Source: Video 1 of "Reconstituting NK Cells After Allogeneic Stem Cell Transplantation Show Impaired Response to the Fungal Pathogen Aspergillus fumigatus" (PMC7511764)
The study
The authors isolate primary human natural killer (NK) cells from blood of allogeneic stem cell transplant recipients and healthy donors, and study how they respond to the fungus Aspergillus fumigatus. CD56 is an NK cell surface receptor that binds the fungus.

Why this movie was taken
It is an example of the recordings used to compare CD56 on patient cells (120 days after transplant) and healthy cells. Which of the two is shown is not stated. The tracking protocol mentions no added fungus. CD56 was sparsely labelled with an antibody carrying the dye SeTau-647 (grey-white spots), and the basal plasma membrane was imaged at room temperature with inclined-sheet (HILO) illumination at 50 ms exposure. Magenta circles mark detected single spots; yellow lines are local tracks; both were added by tracking software (TrackMate). Single panel. Printed clock runs from 0 to 25000 ms. Scale bar 2 µm.

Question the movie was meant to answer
How do individual CD56 molecules behave over time in the plasma membrane of NK cells?

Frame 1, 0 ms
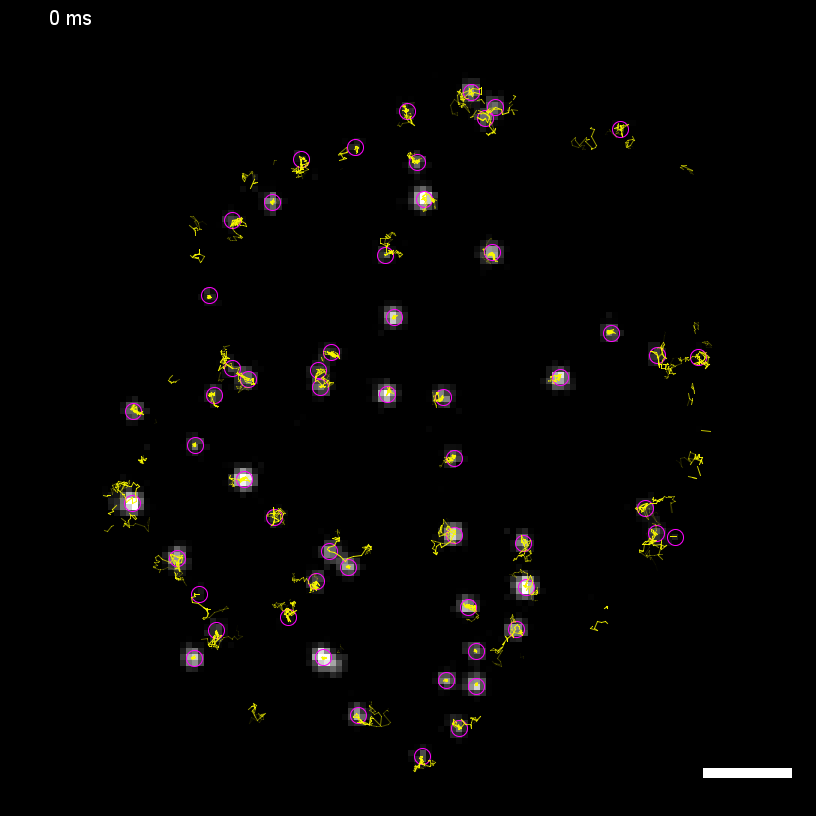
The system is the basal plasma membrane of a human NK cell. CD56, an isoform of the adhesion molecule NCAM, reaches out of it with a chain of immunoglobulin-like and fibronectin-like domains. How it is held in the membrane is disputed: protein studies of NK cells report the transmembrane 140 kDa form (reviewed in PMC7358009), whereas a transcript study found mostly the lipid-anchored 120 kDa form (PMC6678613). This matters, because a lipid-anchored receptor cannot bind cortical actin directly. In either case the actin meshwork, binding partners and clustering can slow, confine or anchor a diffusing receptor. In other work, CD56 gathers where NK cells touch *Aspergillus*, which depends on actin (PMC5522490), so its mobility at rest probably affects how readily it can be recruited. No fungus is mentioned here, so this is presumably the unstimulated membrane.

About 55 detected spots spread over a footprint roughly 14 to 15 µm across, consistent with one flattened cell. CD56 is dispersed, with no single dominant cap, although sparse labelling hides most of the population. Its mobility already looks mixed: some molecules stay within a compact knot of about 0.2 µm, while others wander for 0.5 to 1 µm, many of them near the cell margin. Because tracks are drawn at time zero, they must include upcoming positions. Several bright spots barely move, possibly small CD56 clusters, though antibody crosslinking or several dyes per antibody could also explain their brightness.

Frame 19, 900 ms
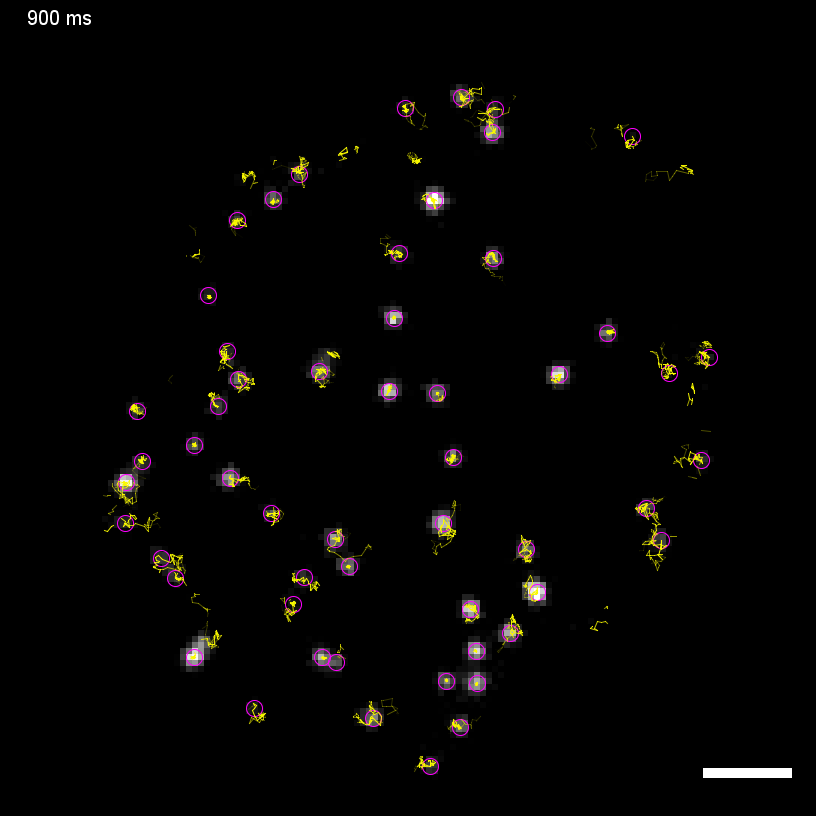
CD56 keeps diffusing, each molecule largely on its own. Over 0.9 s, neighbouring spots move in different directions by different amounts, which argues against the whole membrane drifting. A subset is almost fixed: several interior molecules and a small group in the lower part of the cell shift by less than about 0.05 µm, as expected if actin or a binding partner holds them, though this is a guess. Others explore a few tenths of a micrometre without travelling far, which fits slow or confined diffusion.

Brief encounters also occur. Near the lower left margin, one mobile molecule reaches a nearly stationary neighbour until their images merge. Nearby, one spot resolves into two, and another overlapping pair blends and then separates. Such closeness is below optical resolution, so it does not prove binding. It also tempers my earlier reading: some bright spots are probably just overlapping molecules, and not all of them barely move. Dimming elsewhere could be bleaching or loss of focus.

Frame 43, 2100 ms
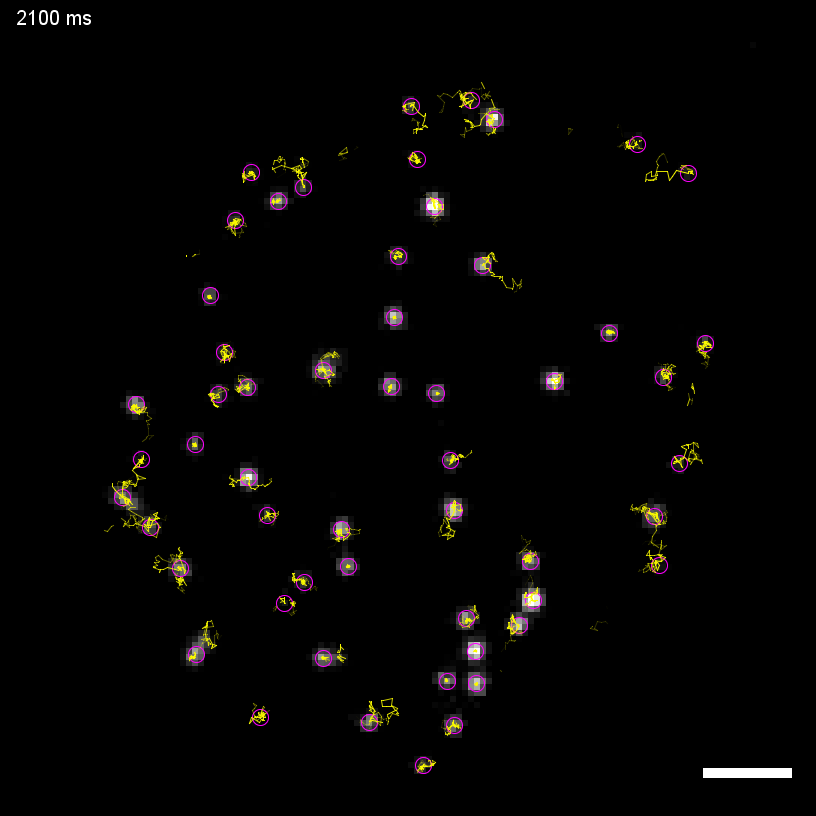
CD56 keeps its split behaviour, and the split now looks more stable. The interior molecules and the small lower group that were nearly fixed before 900 ms have still moved less than about 0.05 µm after a further 1.2 s, so their confinement outlasts many 50 ms exposures. Other molecules shift by 0.3 to 0.5 µm, including one in the left interior and another near the right margin. Near the cell centre, a mobile molecule wanders beside a fixed one only about 0.7 µm away. Such contrast suggests restraint acting on individual molecules or small membrane patches, probably through cortical actin or binding partners, rather than uniformly slow membrane. Adhesion of the antibody label or receptor to the glass is another possibility.

The merged pair near the lower left margin resolves into two spots by about 1300 ms, so that encounter was brief. Higher on the left margin, two neighbours later blend into one image. These contacts give no evidence of lasting assembly.

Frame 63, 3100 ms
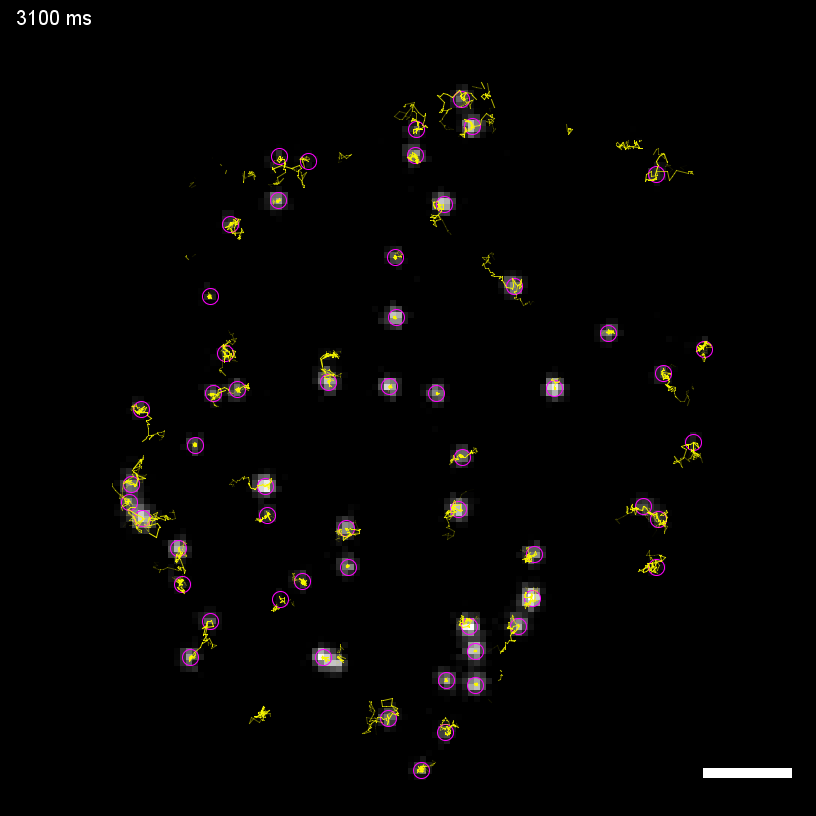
CD56 stays split into held and free molecules, and the free ones now show their reach. The fixed interior molecules and the core of the lower group still hold within about 0.05 µm, so their restraint outlasts 3 s. In the upper right interior, by contrast, one molecule moves about 0.8 µm toward the cell's right side in fairly even steps. Another in the left interior travels about 0.4 µm. Such runs may be chance stretches of free diffusion; guidance along actin-bounded corridors or active transport is possible, but one second cannot tell.

Contacts again come apart. At the lower left margin, a blended pair separates to about 0.9 µm within 0.5 s, then stays apart. Near the lower centre, a mobile molecule hovers 0.3 to 0.5 µm from a fixed one and partly blends with it by 3100 ms, perhaps sharing a confining membrane patch. Three molecules also crowd together at the left margin, which does not yet show clustering.

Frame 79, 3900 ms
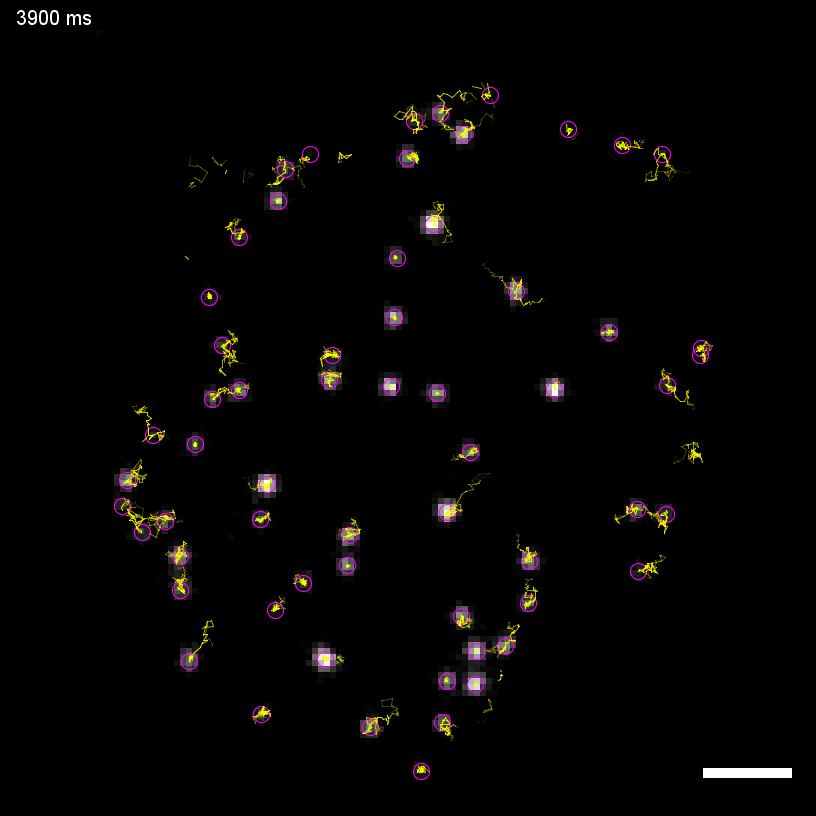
CD56's contacts prove reversible, and its long runs stop. The molecule in the upper right interior that had travelled about 0.8 µm now stays within roughly 0.1 to 0.2 µm, which weakens sustained active transport and better fits free diffusion interrupted by temporary confinement. The molecules crowded at the left margin spread into four separate spots by 3900 ms, so the crowding was probably overlap rather than a stable cluster.

Other molecules meet. At the lower left margin, two CD56 spots about 0.9 µm apart converge in roughly 0.65 s and blend, leaving one resolved spot. If these are the pair that separated earlier, their re-encounter may reflect a shared membrane compartment or simply chance. The remaining spot is dim, so loss of one label is also possible. Near the lower centre, the partly blended pair becomes one bright spot by 3650 ms and stays so through 3900 ms, too short to establish binding.

In the lower right interior, one of the brightest molecules falls to about a sixth of its brightness between 3100 and 3250 ms, yet goes on wandering as a dim spot in the same area. Most of its dyes have probably switched off together, rather than a cluster dispersing. The fixed interior molecules still hold, so their restraint nears 4 s.

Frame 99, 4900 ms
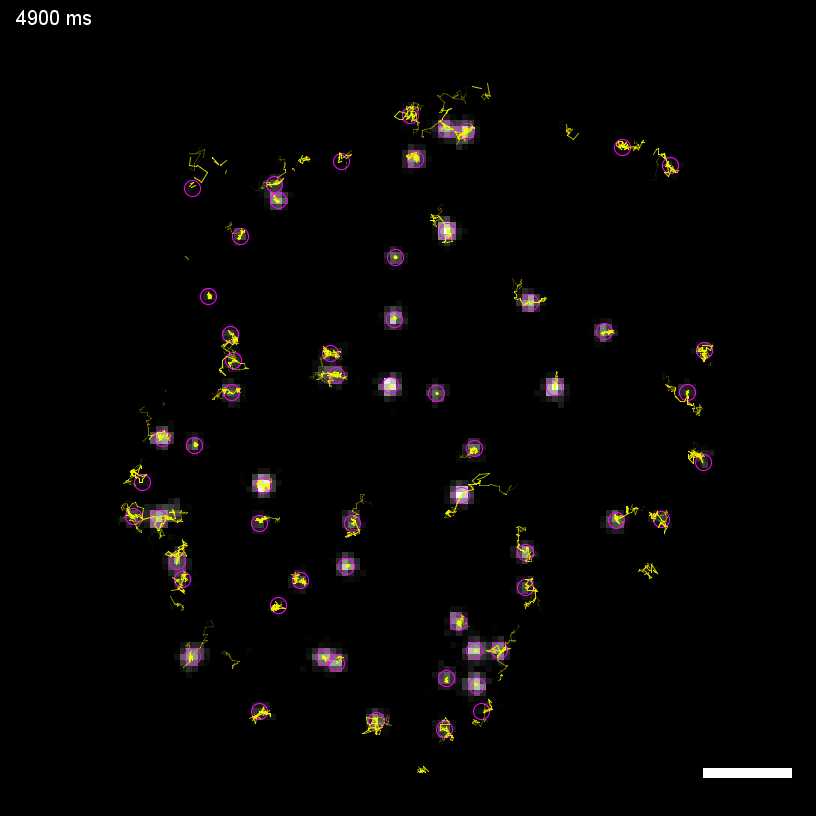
CD56 molecules now switch between held and moving states in both directions, which suggests that much of their confinement is temporary. The bright spot just below the cell centre stays nearly still until about 4550 ms, then moves roughly 0.5 µm by 4900 ms. The bright upper-central spot shifts about 0.3 to 0.4 µm, mostly between 4550 and 4750 ms. The molecule in the upper right interior, which had paused, drifts about 0.4 µm further. Right of the cell centre the opposite happens: a molecule that had wandered about 0.5 µm since 2100 ms comes to rest by about 4500 ms, as if caught by an anchor. Release from, or capture by, an actin-bounded patch or a short-lived partner could produce such changes; so could chance steps. In other cells, ion channels tracked over imaged cortical actin show the same mixture of confinement and hops between actin-bounded compartments (PMC5500227).

The blended spot near the lower centre resolves into two dimmer spots about 0.3 µm apart by 4900 ms, so that association lasted only about a second and was probably overlap or a brief encounter. At the lower left margin, CD56 molecules crowd together again. The most fixed interior molecules and the core of the lower group still hold within about 0.05 µm, so a firmly restrained subset persists for nearly 5 s.

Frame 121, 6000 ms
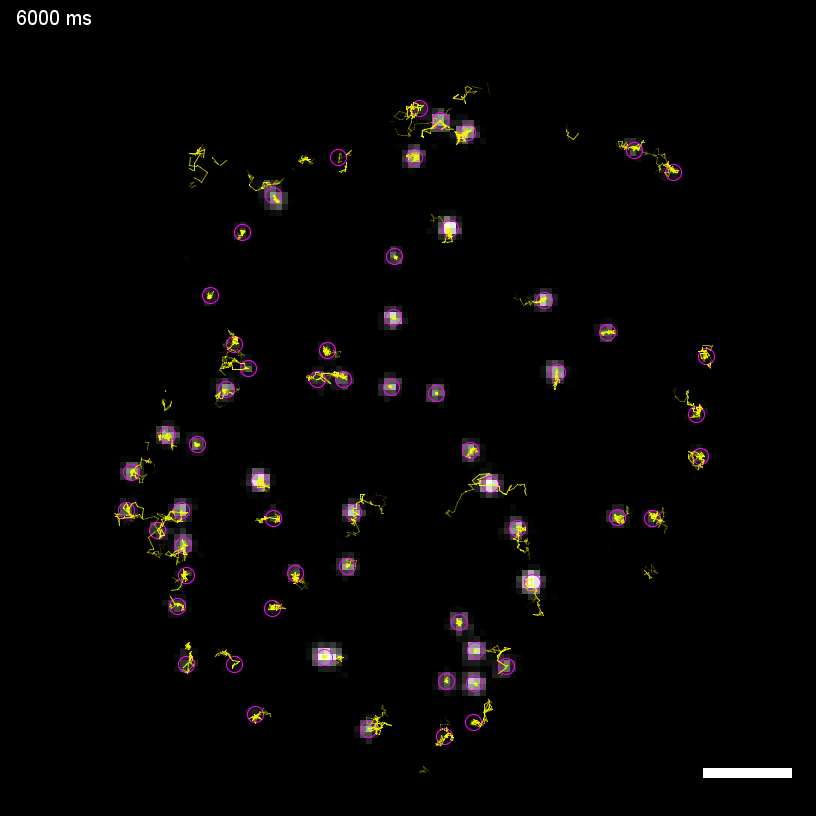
CD56's re-encounters now look partly local. The pair near the lower centre blends, resolves to about 0.4 µm apart by 5650 ms, then blends again by 6000 ms, as two molecules sharing a confining membrane patch would, although chance remains possible. Elsewhere contacts come apart: the lower left crowd spreads into separate spots, and in the left interior a merged image resolves into two about 0.6 µm apart. A mobile molecule comes within about 0.3 µm of a held member of the lower group near 5050 ms and is about 0.7 µm away again by 6000 ms, so the held molecule does not keep it.

The bright molecule below the cell centre keeps wandering after its release, ending roughly 0.7 µm away, with a partial reversal around 5800 ms that argues against steady directed transport.

Brightness changes independently of mobility. The central held spot dims in place, probably through loss of one of several dyes. The molecule in the lower right interior that had dimmed near 3200 ms regains its earlier brightness in two steps, near 5050 and 5300 ms. Return to about the old level in steps fits dyes switching back on better than new receptors joining, though saturated pixels keep the match approximate. The firmly held interior molecules and lower group core remain anchored, now for about 6 s.

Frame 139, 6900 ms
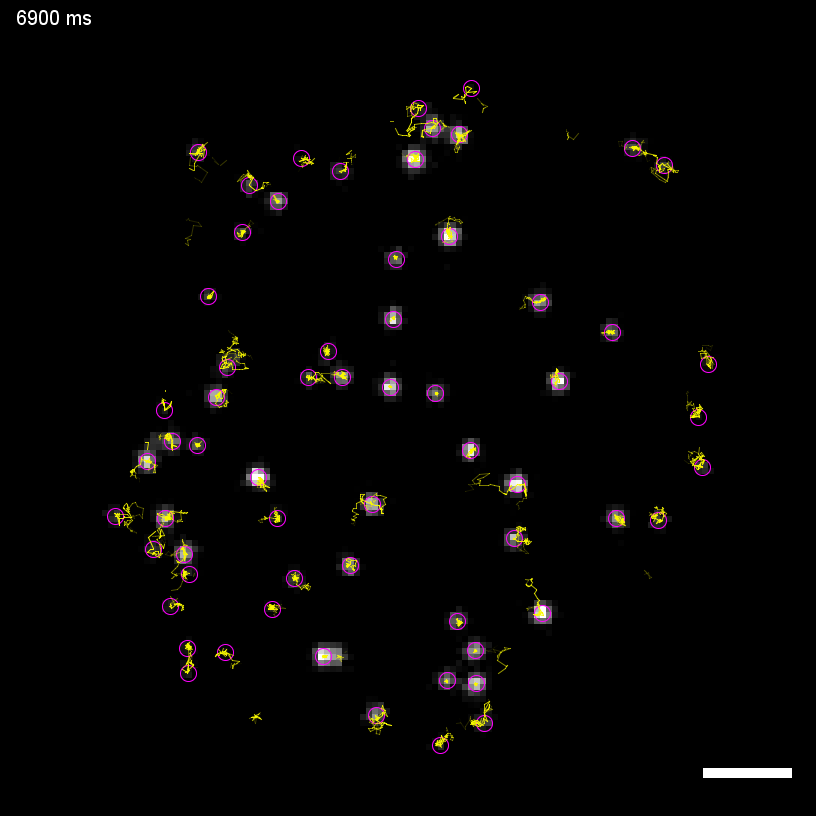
CD56 keeps alternating between holding and moving, and the mobile molecules are not captured by held ones. In the lower right interior, the molecule that had brightened lingers until about 6300 ms, then moves roughly 0.6 µm toward the lower margin by 6900 ms. It stays bright and compact as it moves, which argues against chance overlap of independent molecules and better fits one receptor carrying several dyes or a small complex that travels together. A small complex can therefore not be excluded, and brightness need not mean anchoring.

Near the lower margin, a mobile molecule comes within about 0.5 µm of the fixed lower group around 6450 ms and retreats by 6750 ms, while the group stays put, now for nearly 7 s. The lower-centre pair stretches and blends repeatedly without parting, again consistent with a shared confining patch. Several held interior spots brighten in place, including a central one, so dye blinking or focus may explain some of the earlier dimming I attributed to dye loss.

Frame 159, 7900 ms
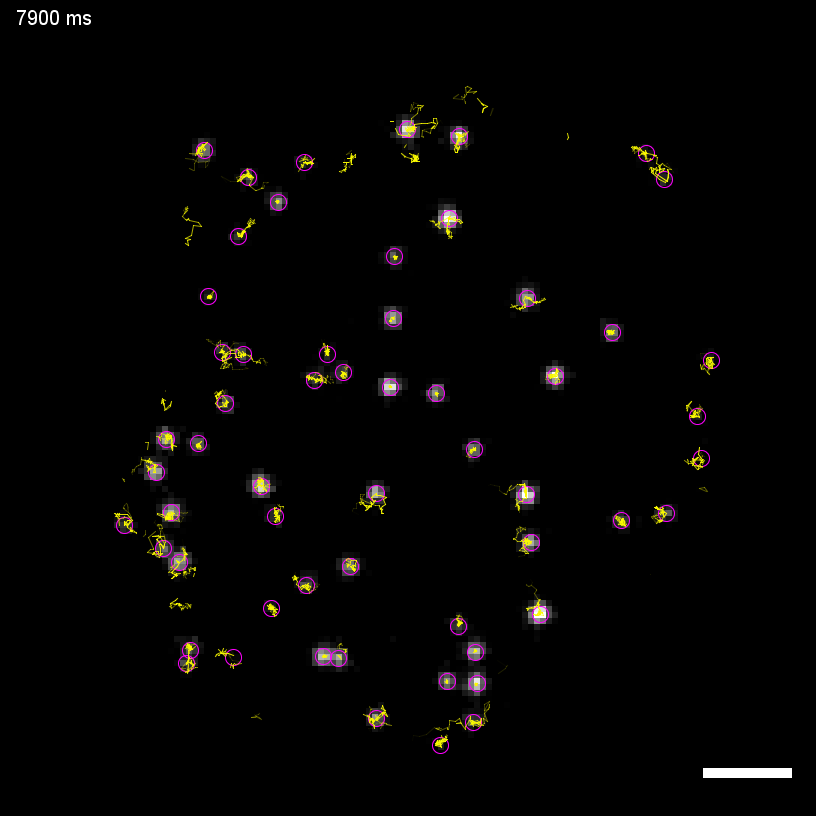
CD56 molecules keep changing between moving and held states, and this interval catches a clear stop. The bright molecule in the lower right interior, which had just run about 0.6 µm, now stays within roughly 0.1 µm for the whole second. No resolved neighbour sits beside it, so an actin-bounded patch or an unlabelled partner could be holding it. The molecule released earlier below the cell centre also slows, wandering within about 0.3 µm. The bright upper-central spot instead hovers, then shifts about 0.3 to 0.4 µm, mostly after 7550 ms.

Close pairs still come apart: a single image in the left interior resolves into two from about 7400 ms, and the lower-centre pair ends about 0.35 µm apart, still within its shared patch.

Near the upper margin, a bright held spot dims sharply in place between 7050 and 7250 ms, more like dye loss or blinking than diffusion away. The anchored interior molecules and lower group core hold, now for nearly 8 s.

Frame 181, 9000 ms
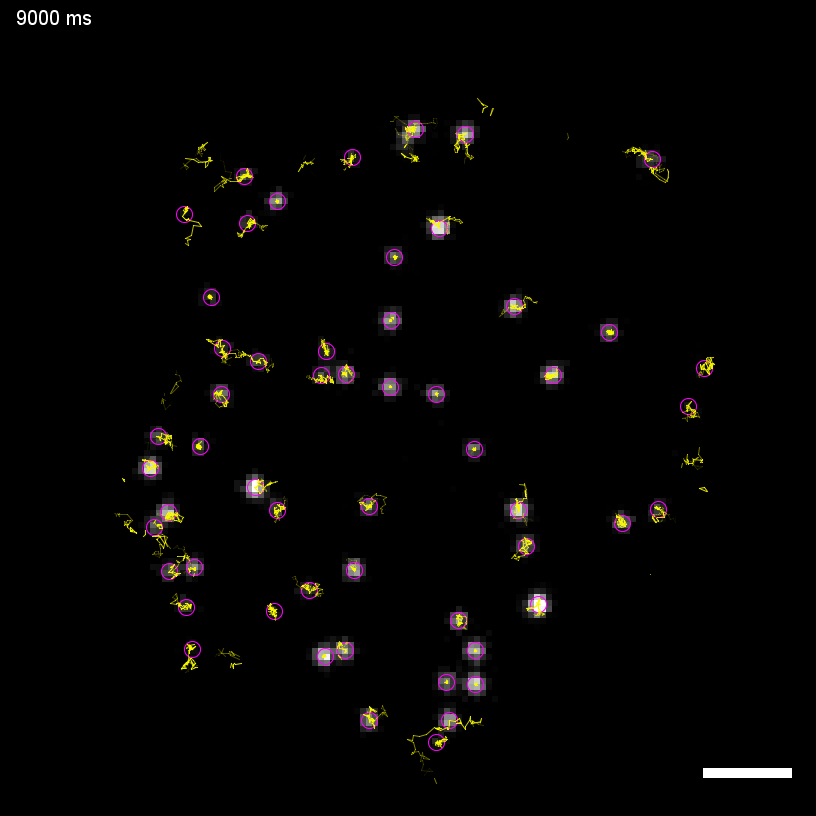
CD56's held and free molecules keep their separate behaviours, and the label now shows how poorly brightness reports clustering. The anchored interior molecules and lower group core still hold within about 0.05 µm, so their restraint reaches roughly 9 s. The central held spot drops to about 60% of its brightness near 8300 ms and partly recovers by 9000 ms, all without moving; that fits dyes switching on and off better than receptors leaving a cluster. Loss of a spot near the upper left margin after it dims is probably bleaching, although defocus is possible.

The bright molecule in the lower right interior stays within about 0.2 µm of one place, extending its pause to about two seconds. The upper-central molecule instead wanders locally until 8450 ms, then shifts about 0.3 µm by 8650 ms, as hop-like escape between neighbouring actin-bounded patches would produce, though ordinary diffusion could too.

The left interior pair blends around 8250 to 8450 ms, then separates to about 0.85 µm, again without lasting association.

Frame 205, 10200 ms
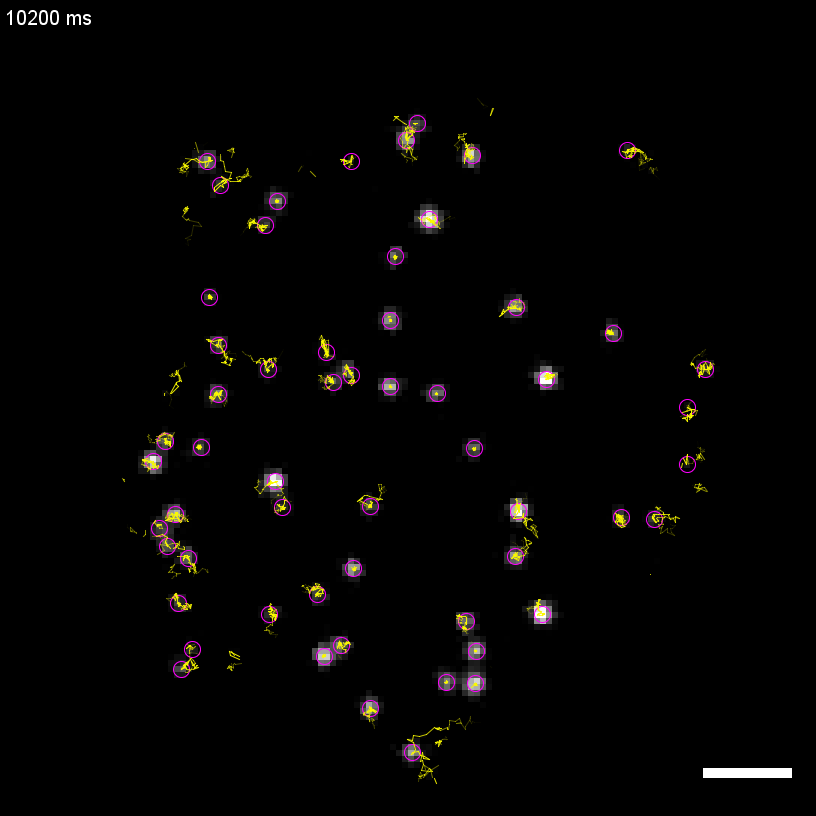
CD56 diffuses freely along one part of the cell edge while other molecules stay held. Near the lower margin, a mobile molecule moves about 1.1 µm leftward. It drifts slowly until about 9600 ms, covers roughly 0.5 µm by 9800 ms, then slows again. Such uneven steps fit diffusion with brief holding or hops between actin-bounded compartments better than steady transport, although a close neighbour makes its identity less certain. That neighbour is no longer resolved by 10200 ms.

The outer limit of labelled CD56 is also changing. At the upper margin the outermost molecule now lies about 1 µm further in than at 0 ms, while held molecules below it have not shifted, so the whole cell is not drifting. That edge may be retracting or lifting off the glass; loss of the outermost labels could give the same picture.

The lower-centre pair stays resolved at 0.4 to 0.5 µm. Its brighter member barely shifts while its partner wanders beside it, so unequal restraint may explain their proximity better than my earlier shared patch. A molecule reappears near the upper left margin by about 9600 ms. If it is the lost one, blinking or refocus fits better than bleaching. The anchored interior molecules and lower group core still hold, now for about 10 s.

